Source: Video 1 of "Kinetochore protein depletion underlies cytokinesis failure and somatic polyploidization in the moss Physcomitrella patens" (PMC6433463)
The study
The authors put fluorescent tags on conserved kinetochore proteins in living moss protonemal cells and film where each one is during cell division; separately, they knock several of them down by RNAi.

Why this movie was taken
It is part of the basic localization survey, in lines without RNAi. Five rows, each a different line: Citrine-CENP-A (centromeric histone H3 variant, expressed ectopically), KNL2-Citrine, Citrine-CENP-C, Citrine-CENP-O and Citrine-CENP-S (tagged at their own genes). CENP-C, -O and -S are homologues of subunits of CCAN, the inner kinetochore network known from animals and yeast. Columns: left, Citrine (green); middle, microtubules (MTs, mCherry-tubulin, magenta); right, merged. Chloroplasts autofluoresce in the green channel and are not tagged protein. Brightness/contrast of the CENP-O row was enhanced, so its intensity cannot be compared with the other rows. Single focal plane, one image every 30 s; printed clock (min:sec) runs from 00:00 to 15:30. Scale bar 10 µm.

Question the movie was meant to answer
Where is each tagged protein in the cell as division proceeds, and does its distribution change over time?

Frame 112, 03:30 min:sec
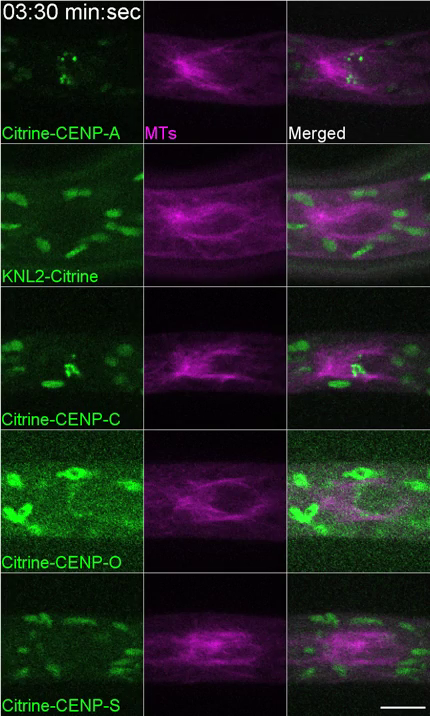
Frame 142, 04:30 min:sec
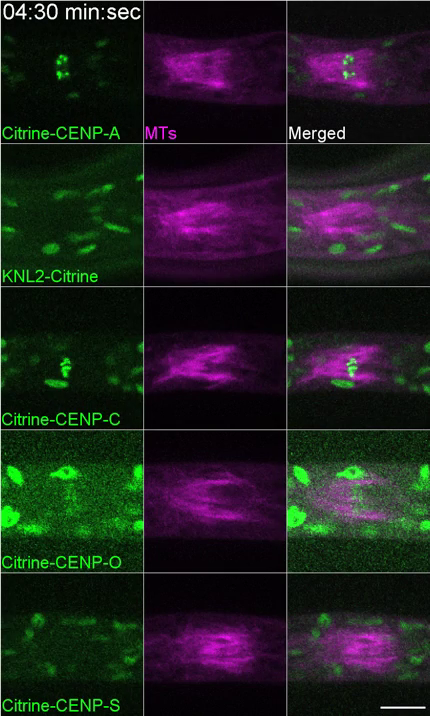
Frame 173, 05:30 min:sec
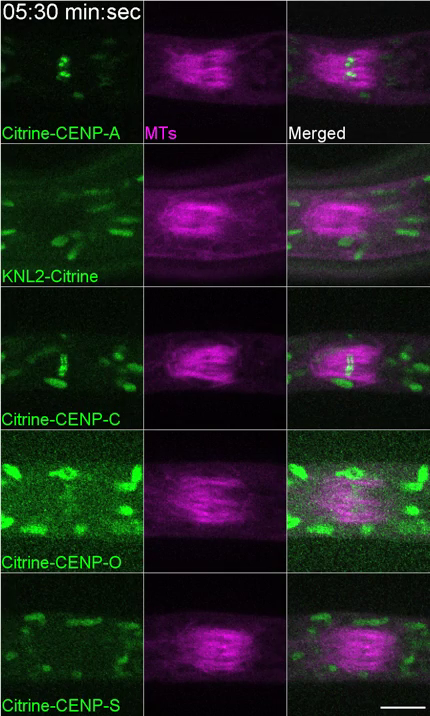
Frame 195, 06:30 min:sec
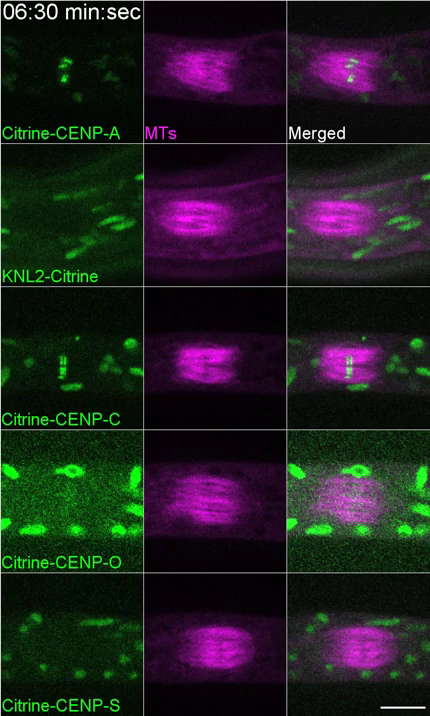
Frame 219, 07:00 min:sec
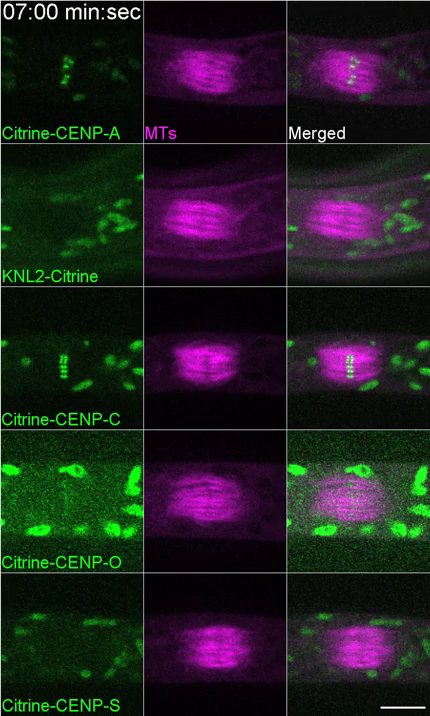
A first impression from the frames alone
Weak CENP-O line at the spindle equator, where a nuclear-only CCAN homologue would not be expected. Seen: after the nuclear pool disperses, CENP-O forms a dotted arc at 03:30, a speckled band at 04:30, and a thin line from about 07:00 to 10:00. The line broadens at 10:30 as a tubulin-poor gap opens at the same equator. Centromeres follow the same sequence in the CENP-A and CENP-C cells. Known: published accounts list CENP-C as the only conserved CCAN component at moss kinetochores. Inference: a small CENP-O pool may sit on chromosomes or kinetochores, just above background. Caveats: contrast is enhanced in this row, no pairs resolve, and there is no centromere marker. The patch away from the original focus after 11:30 later merges with a chloroplast, so only the other patch supports the split.

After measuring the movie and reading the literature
Faint CENP-O band splits with dividing moss chromosomes
In dividing moss cells a little of the protein CENP-O stays in a faint band at the middle of the spindle, as the authors' own figure legend already notes, and in both cells that could be examined this band splits in two when chromosomes normally separate.

In animals CENP-O is part of the inner kinetochore. The source paper says it is never enriched at moss kinetochores. The first reader saw a faint CENP-O line at the spindle equator and proposed a small chromosome or kinetochore pool.

What cannot be tested comes first. No CENP-O cell carries a DNA or centromere marker, and no untagged cell was filmed at equal gain, so attachment to chromosomes is inferred and kinetochore binding is untested.

The line is real in 2 of 2 CENP-O cells. In Video 1 it passes from arc to band to thin line, 22-45% above nearby cytoplasm. A score requiring the centre to exceed both flanks is 0.137, positive in 9 of 9 metaphase time points, but about zero in CENP-S and KNL2. In Video 3, tagged at the other end, there is an oval in prometaphase (78% above background) and then a line. The same static score is weak there (0.030, 8 of 13); the line shows by eye and in re-centred fits. Those fits also give 16-18% in the control rows, so the floor is not zero.

The band also splits in 2 of 2 cells. Around the plate at anaphase onset, the best symmetric V scores 0.022 in Video 1 (0 of 161 other positions as high) and 0.048 in Video 3 (0 of 1,064); CENP-S and KNL2 reach 0.003 and 0.005. These are ranks chosen after seeing the kymograph. The positive control is mixed: CENP-A passes, but CENP-C, whose split is obvious by eye, fails because its arms are unequal. The test can therefore miss real splits, and absence in the two control rows is weaker evidence than the scores suggest.

Leaving the equator argues against a midzone protein and for a pool travelling with chromosomes. Chromatin versus kinetochore stays open: late-metaphase width is close to that of CENP-C and the early arc resembles Nuf2 and SKA1, but no paired dots resolve and the prometaphase oval is broad, like the H2B plate.

Most of this is in print. Figure 1-figure supplement 3B marks the arc and line, and its legend says 'weak midzone localization from prometaphase to anaphase'. The nearest other paper opened, on Arabidopsis, finds CENP-O cytoplasmic. What I did not find reported is the split, seen in two cells. Two-colour z-stacks with CENP-C and H2B, plus an untagged line, would decide.

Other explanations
1. Kinetochore pool too weak to resolve (about 30%, a sub-case of the above). For: late-metaphase width 1.54 µm against CENP-C 1.48; the 03:30 arc resembles Nuf2 and SKA1 arcs. Against: no pairs; broad prometaphase oval.
2. Spindle midzone protein, as the legend word 'midzone' could suggest (about 9%). For: equatorial in metaphase. Against: the band divides and leaves the equator in 2 of 2 cells.
3. Exclusion or edge effect, or protein in a tubulin-poor gap (about 9%). For: the phragmoplast region is dark in green, and late arms (after about 12:00) lie near its edges. Against: the score requires the centre to exceed both flanks; CENP-S and KNL2 rows lack it (2 of 2), though they are shown at lower contrast.
4. Chloroplast haze, autofluorescence or bleed-through (about 7%). For: chloroplasts touch one end of the band; no untagged control exists. Against: it survives a stricter chloroplast mask, recurs in a second line and follows mitotic timing.

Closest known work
Nearest: PMC6433463 (source, opened): same signal, same cell type, called weak midzone localization; left as new only that it divides at anaphase, in 2 cells. PMC12526889 (Arabidopsis 2025, opened at passages): CENP-O cytoplasmic throughout, not at kinetochores, mutant without obvious phenotype; repeats that only CENP-C localizes in moss. PMC10605258 (review, opened at passages): repeats that moss CENP-O is not at kinetochores. PMC12708537 (moss screen 2025, opened at passages): LACH at the spindle midzone without kinetochore dots and SpinMi at the spindle and phragmoplast midzone; different proteins. PMC3445539 (abstract only): human CENP-O belongs to a kinetochore subcomplex.

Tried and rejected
Simple peak search: picked chloroplast edges in CENP-S and KNL2. First kymograph with a wrong main-movie pixel scale, corrected to 44 px = 10 µm. First local split test started CENP-C from its mid-metaphase position and failed; re-run from the plate at anaphase onset, where CENP-A passed and CENP-C still failed under a straight symmetric V. Comparing 'above the 99.9th percentile' as evidence: dropped, since the best of many hits exceeds it in every row. Transverse span: too noisy. Automated H2B width: spoiled by label text and saturation, used by eye only.

